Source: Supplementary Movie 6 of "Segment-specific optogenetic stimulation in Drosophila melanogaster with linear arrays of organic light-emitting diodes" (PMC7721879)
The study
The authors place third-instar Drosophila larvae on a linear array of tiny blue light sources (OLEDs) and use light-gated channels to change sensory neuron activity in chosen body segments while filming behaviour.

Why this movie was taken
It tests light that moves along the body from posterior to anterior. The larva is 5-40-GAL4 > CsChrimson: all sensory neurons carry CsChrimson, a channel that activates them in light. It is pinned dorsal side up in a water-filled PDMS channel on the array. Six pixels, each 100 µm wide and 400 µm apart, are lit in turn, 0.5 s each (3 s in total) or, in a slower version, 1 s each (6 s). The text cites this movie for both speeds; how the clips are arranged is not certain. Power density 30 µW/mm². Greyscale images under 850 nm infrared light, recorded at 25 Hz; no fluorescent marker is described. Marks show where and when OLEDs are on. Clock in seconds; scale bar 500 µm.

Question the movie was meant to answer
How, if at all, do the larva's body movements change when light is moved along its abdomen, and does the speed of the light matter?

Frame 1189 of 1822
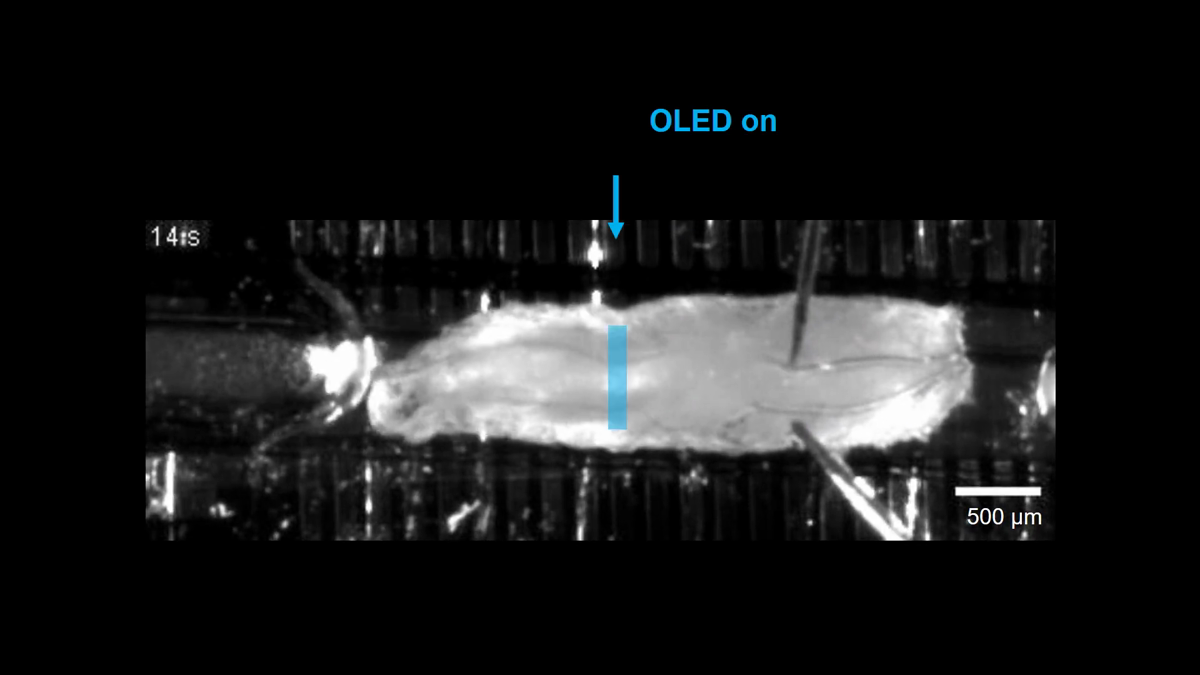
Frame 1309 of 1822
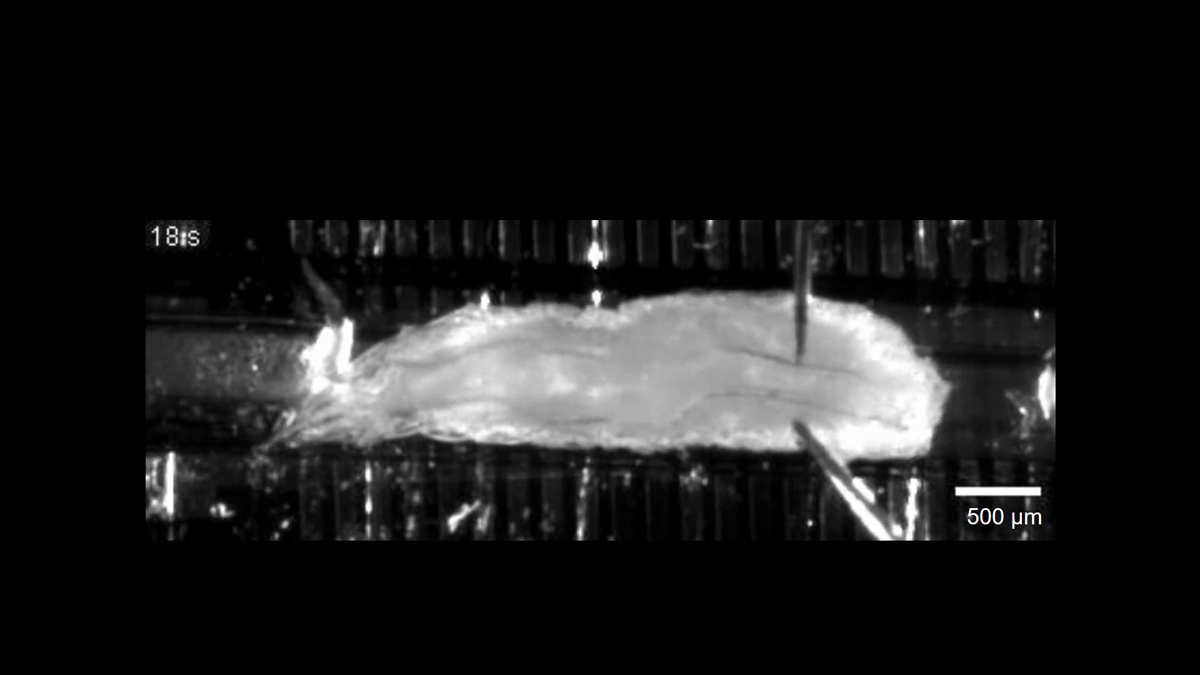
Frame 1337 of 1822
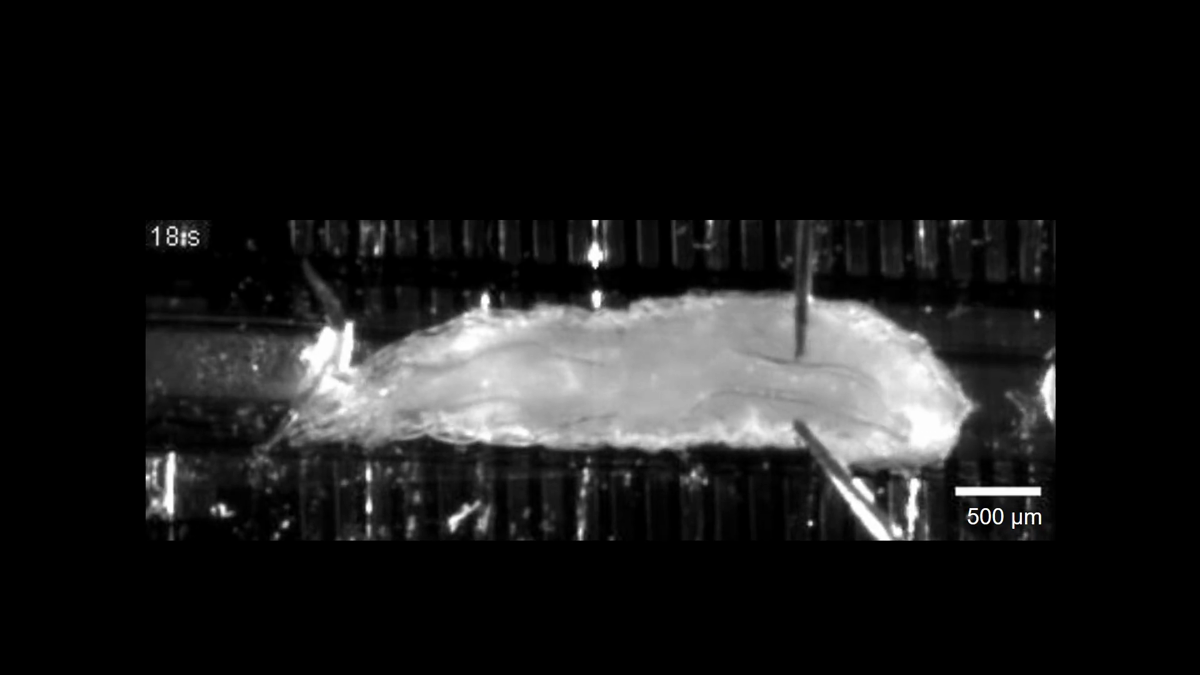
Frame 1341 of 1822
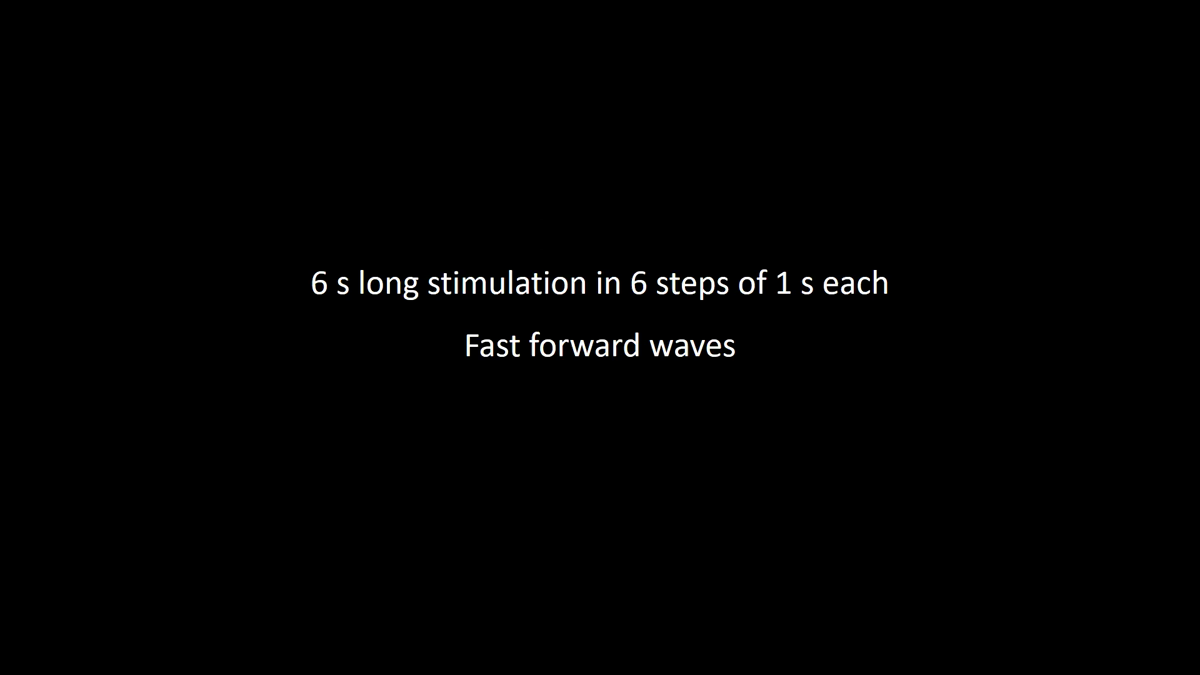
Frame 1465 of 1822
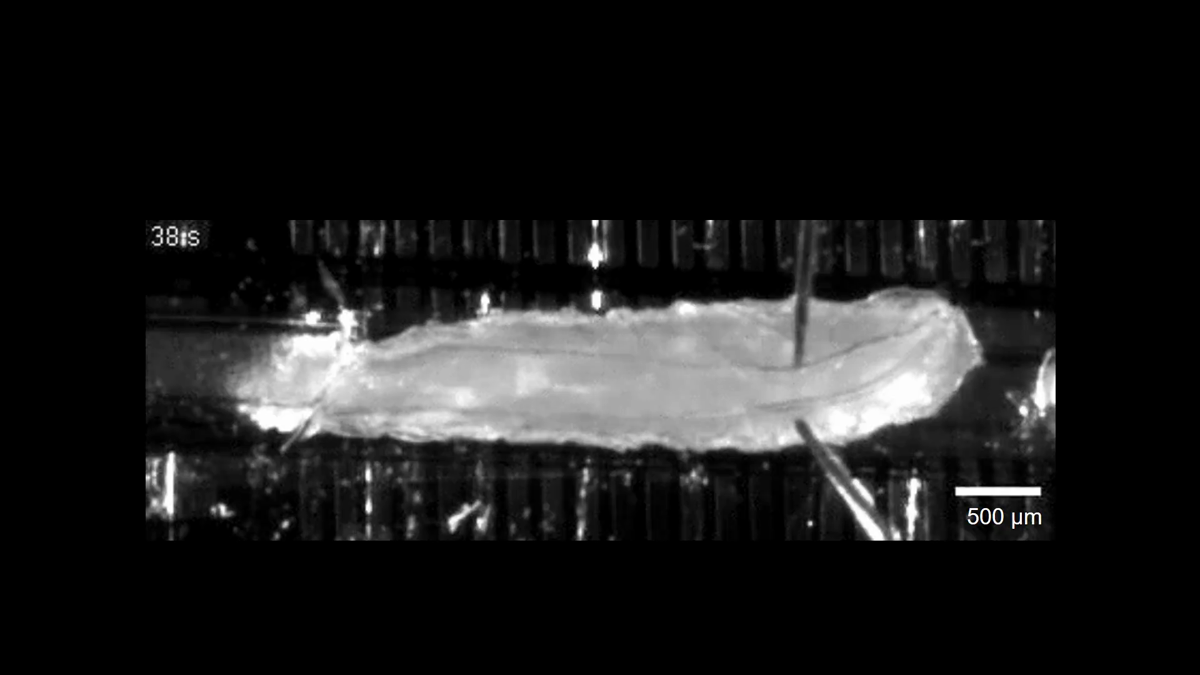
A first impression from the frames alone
Both slow trials reach almost the same posture about 4 s after light onset, then go opposite ways. Seen: at frames 1189–1197 (14 s) and 1665 (44 s) the light is at the same site, the head is drawn in to almost the same place, tissue ahead of the light is bunched, tissue behind is smooth and the rear is extended. Afterwards contraction runs tailward in the first trial (to frame 1309), while the front clears headward and further forward waves follow in the second (frames 1717–1821). Inference: early movement may be partly locked to the stimulus despite different earlier histories, and direction may be chosen after this shared state. This qualifies the note that the waves are not locked to the light. A flank notch near this light site seems to remain after the light has gone (frames 1249–1301), so it may be a fixed crease rather than a boundary set by the light.

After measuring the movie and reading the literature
Two slow-light trials look alike, then diverge
When light crept slowly from tail to head along a pinned fly larva, both of the two trials shown drew the front of the body back at about the same time; one was followed by a backward wave and the other by more forward waves, an outcome the authors already report, and two trials cannot show that direction is chosen at that shared moment.

A larva crawls by waves of muscle contraction passing along its body. Here light moved slowly from tail to head over sensory neurons, and the first reader noticed that two trials looked almost identical about four seconds in, then went opposite ways.

What cannot be settled comes first. There are only two slow trials, apparently from one larva, with no neural recording and no further movie of this protocol, so whether direction is chosen after a shared state is untested.

The resemblance is real but partial, in 2 of 2 trials. Aligned to light onset, images match best at 4.0-4.5 s. Both fronts are drawn tailward and re-extend by similar amounts. But the reader's frame pair is offset by 0.7 s, and the bunched tissue lies more than one light-pixel pitch further forward in the first trial, where it stays put; in the second it travels headward. The first trial's front end is also bent aside. Matches as good or better occur at other times and lags. The flank notch exists before the nearby pixel lights and after it goes off, so it does not mark the light's edge.

Afterwards the second trial sends repeated waves headward. In the first, my measure of tailward progression is weak and mixed; the paper's trace shows it more clearly. Front-end movements keep correlating after the supposed split, so not everything diverges.

The reading I favour, at about 40%, is that both trials start from rest at light onset and cycle with a similar period near 2.6 s. Much speaks against it as a rule: only the second slow trial, 1 of 4, keeps a clear cycle; the first misses most of a later pull and has an extra early one; neither fast trial repeats at that period; first-pull latency differs between speeds; and the few independent time shifts make the correlation weak evidence. Locking to the fourth pixel is a rival, opposed by the fast trials, in which the main pull comes before that pixel lights. Coincidence remains open.

The outcome is published. The paper says slow light turns the wave backward in quiescent larvae and gives fast forward waves in crawling ones, and Fig. 7d plots both traces, close near the fifth pixel, without comment. Reversal at anterior pixels is counted in Fig. 6. Known segment-dependent neurons offer a candidate mechanism, and rhythm reset is known in isolated nervous systems.

One caution: the 'fast forward' clip is as still as the other in the two seconds before light, so it does not itself show the different prior state; earlier crawling may be off screen.

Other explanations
(1) Pixel-by-pixel locking: pixel 4 onset (3.04 s) triggers the shared pull. For: it rises 0.1-0.4 s after pixel 4 in 2 of 2 slow trials. Against: in 2 of 2 fast trials the main pull peaks at 1.3-1.4 s, before pixel 4 lights at 1.6 s; fast B's second pull falls at pixel 6; slow2 pulls again without light. About 25%.
(2) Coincidence: one cycling larva often passes through similar postures. For: matches as good or better at other lags, n=2, few independent shifts. Against: the aligned 4.0-4.5 s match is the best in its rows. About 25%.
(3) A shared state from which direction is then chosen (the reader's inference). For: image distance is minimal locally at 4-4.5 s, then grows. Against: bunched zone already more than one pixel pitch apart and head bent in slow1; different preceding waves (Fig. 7d); anterior velocity still correlates after the split (0.48, 4.6-8.7 s); no neural activity recorded. About 10%.
Artefact: repeated frames unlikely (no frame difference below 0.3 grey levels), registration 0.5 px, overlays masked.

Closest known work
Nearest: PMC7721879 (opened; the source): same trials and same forward/backward outcomes, attributed to prior state and light location. Left as new: only the alignment of the two trials and its timing, n=2, which does not establish a mechanism.
PMC12463391 (opened, passages): a-Wave neurons (A1-A3) drive backward and p-Wave (A4-A7) forward locomotion, a candidate circuit for the location effect; no moving light or trial comparison. PMC12088524 (opened, passages): aborted waves reset forward-wave rhythm in isolated CNS and model; not light on sensory neurons in a larva. PMC7605633 (opened, passages): head touch and blue light evoke backward waves; no moving stimulus. PMC3514245 (abstract opening only): direction change after anterior touch.

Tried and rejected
Segment lengths were not measured because borders are not resolvable; optical-flow axial velocity was used instead. Posterior velocity gave no convincing agreement (r=0.25, 3 of 58 shifts as high). Mid-body best lag was 2.67 s (r=0.75), not zero. Onset reset as a general rule was rejected: 0 of 2 fast trials repeat the pull at about 2.6 s. Wave direction by cross-correlation is weak and mixed for slow1. Automatic OLED detection in Movie 5 failed, so Movies 4 and 5 were read by eye. Micrometres rely on the movie scale bar, taken as about 108 px per 500 um by eye (its automatic check returned nothing); this conflicts with the stated 400 um pitch (about 69 px), so pixels are safer.

